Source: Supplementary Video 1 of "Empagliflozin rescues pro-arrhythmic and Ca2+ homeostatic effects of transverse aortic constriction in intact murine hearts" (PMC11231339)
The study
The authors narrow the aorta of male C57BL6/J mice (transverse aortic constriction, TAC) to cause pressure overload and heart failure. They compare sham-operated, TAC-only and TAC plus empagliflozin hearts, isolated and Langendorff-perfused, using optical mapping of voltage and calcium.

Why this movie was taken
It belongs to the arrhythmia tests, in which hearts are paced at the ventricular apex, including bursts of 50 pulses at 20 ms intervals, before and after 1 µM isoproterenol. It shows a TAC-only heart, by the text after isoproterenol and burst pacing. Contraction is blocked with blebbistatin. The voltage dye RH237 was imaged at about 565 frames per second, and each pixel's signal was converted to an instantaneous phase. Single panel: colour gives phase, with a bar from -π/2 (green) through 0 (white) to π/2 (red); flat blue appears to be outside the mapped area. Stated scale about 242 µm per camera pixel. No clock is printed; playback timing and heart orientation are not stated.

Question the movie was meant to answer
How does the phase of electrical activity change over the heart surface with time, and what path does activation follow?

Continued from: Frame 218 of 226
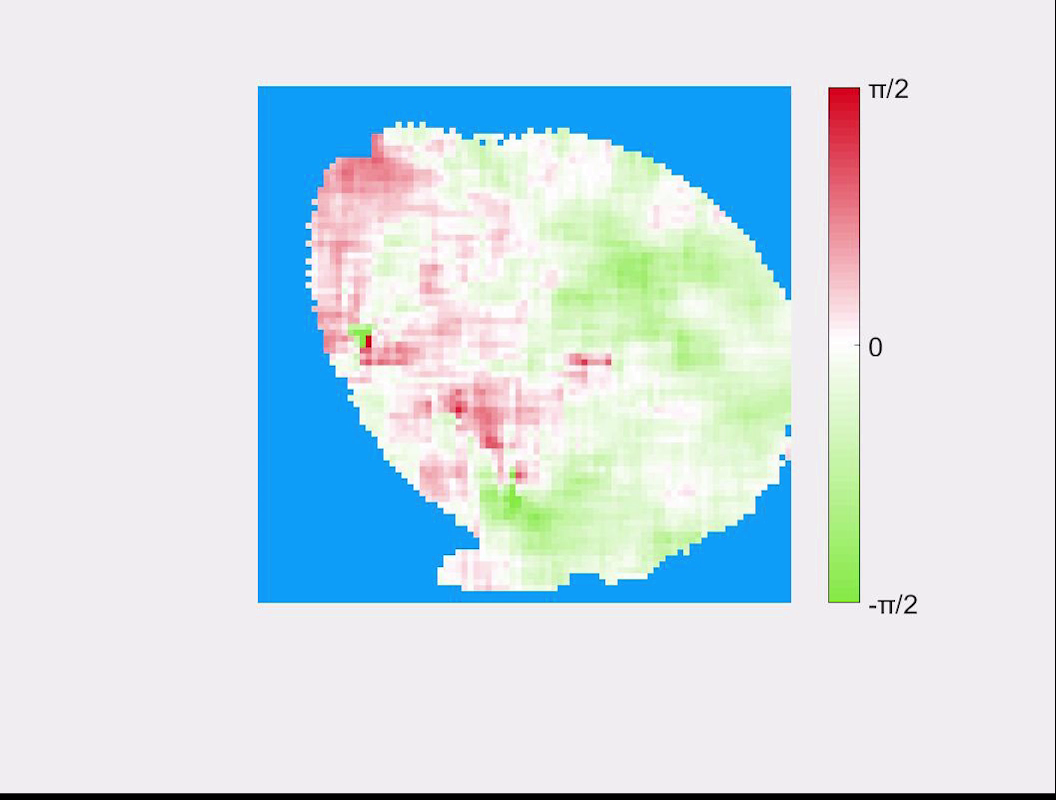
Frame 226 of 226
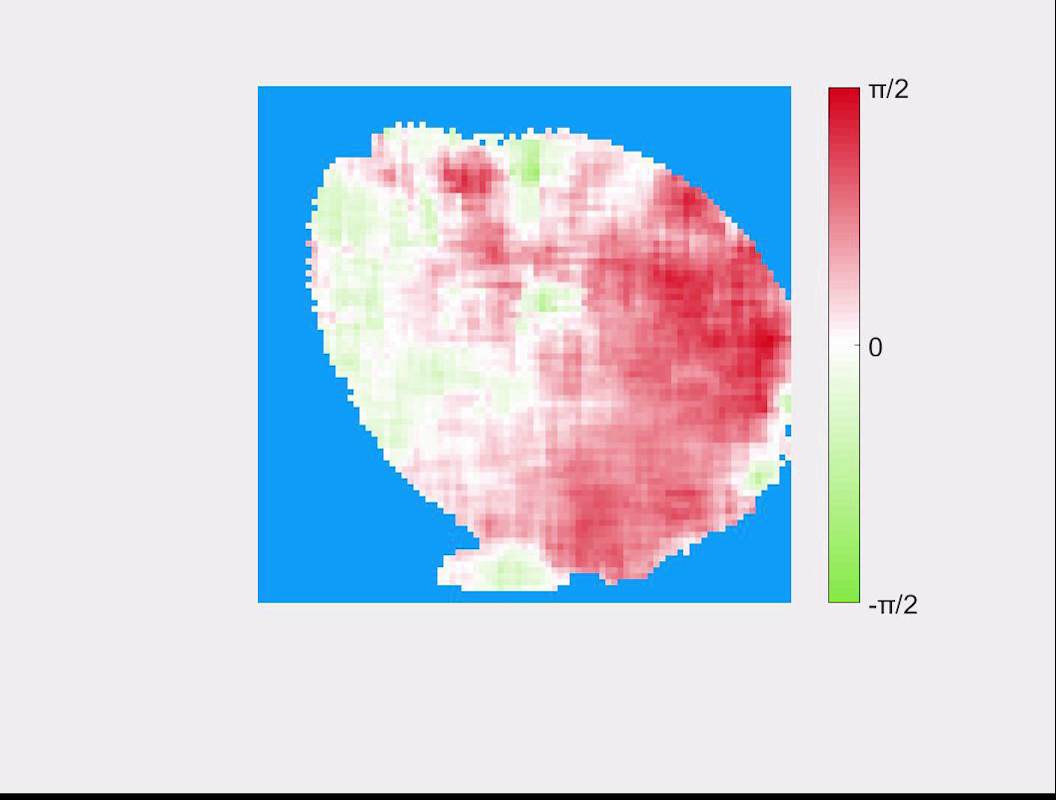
The ventricle begins another pass along the same route and is still in arrhythmia when the recording stops, after roughly twelve cycles without visible slowing or termination. Activity leaves the oblique strand, gathers as a band across the lower flank and mid-surface, and moves to the far wall. The lower far wall peaks first, then the strongest positive phase shifts upward as the flank and projection return to near-zero or mildly negative phase.

Before that, scattered patches appear in the upper muscle, within the far wall and at its lower margin beside the projection, with near-zero muscle between the margin and the flank band. They merge within about three frames, so "sweep" overstated a single continuous front: the far wall probably receives several inputs, perhaps through deeper or hidden muscle, though weak signal could also fragment the map.

The movie shows a stable, repeating path from the flank through the mid-surface and lower muscle to the far wall and upper muscle, but no lasting pivot and no closed surface circuit. Re-entry with a hidden or slow return limb is plausible; a rapid flank focus remains possible.

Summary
In this pressure-overloaded ventricle, gap-junction-coupled myocytes pass depolarisation to neighbours, and recovery must follow before they can fire again. RH237 phase showed one self-repeating rhythm, without visible slowing or termination from frame 1 to 226 (about 400 ms if these are consecutive camera frames). Far-wall waves came every 17–19 frames, near 31 ms.

Activity begins in islands on the first flank, once along an oblique strand (before frame 218), and gathers across the lower flank and mid-surface. It then reaches the far wall, usually from below upward (frames 10, 130 and 226), and lingers in the upper muscle (frame 14). In every cycle most of the surface then falls quiet before the flank reactivates. Patchy conduction or uneven recovery could explain the fragmentation, as could weak signal; in rats after aortic constriction, conduction was more dispersed on the surface and slowed through the wall (PMC4773605). The far wall probably receives several inputs. One movie cannot say whether TAC or isoproterenol caused the rhythm.

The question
Partly answered. Phase switches to positive within one or two frames and decays over about four, so the wave's leading edge can be followed. On average it takes about seven of the 18 frames from the mid-flank through the mid-surface and lower muscle to the far wall; the upper muscle peaks with or just after the far wall and fades last. Frames 5–14 show the first pass, frames 58 and 164 show later flank stages, and frame 226 shows the final far-wall activation. The return to the flank is not traced: in all twelve complete cycles under 5% of the surface was active at the quietest moment, and the upper and inner flank, where a return would run, showed no 18-frame rhythm above chance. Re-entry with a slow or hidden limb is plausible, but a flank focus remains possible. Almost every paired extreme speck lasted one frame and none more than three; conduction block and noise can both create false pivots in phase maps (PMC13705599). Other TAC mouse hearts have shown meandering rotors during tachycardia (PMC12061314), but none is established here. The half-cycle scale leaves upstroke and repolarisation hard to distinguish.

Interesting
1. The small projection follows a slower, irregular rhythm. It activates strongly about eight times, 23–36 frames apart, while the neighbouring lower muscle activates every 18. From frame 111 to 181 the intervals were 34–36 frames, close to every second ventricular wave. Intermittent conduction block or separate, perhaps atrial, tissue could do this. I am fairly sure of the mismatch, unsure of its cause. Raw voltage traces, local pacing and anatomy would test it.

2. The far wall's lower margin partly shares the projection's timing, beyond what chance alignment gives. Its early patches (around frames 147 and 181) are therefore weak evidence that the ventricular wave enters from the unseen side. I am moderately confident. Two-sided mapping would show whether margin and projection are one tissue.

3. The tissue between the wave's end and its restart is also where the signal is least rhythmic. Scar, a slow bundle, breakthrough from deeper muscle or poor signal could explain this. I have low confidence in any one. Panoramic or transmural mapping, signal-to-noise maps and fibrosis staining of the same heart would separate them.

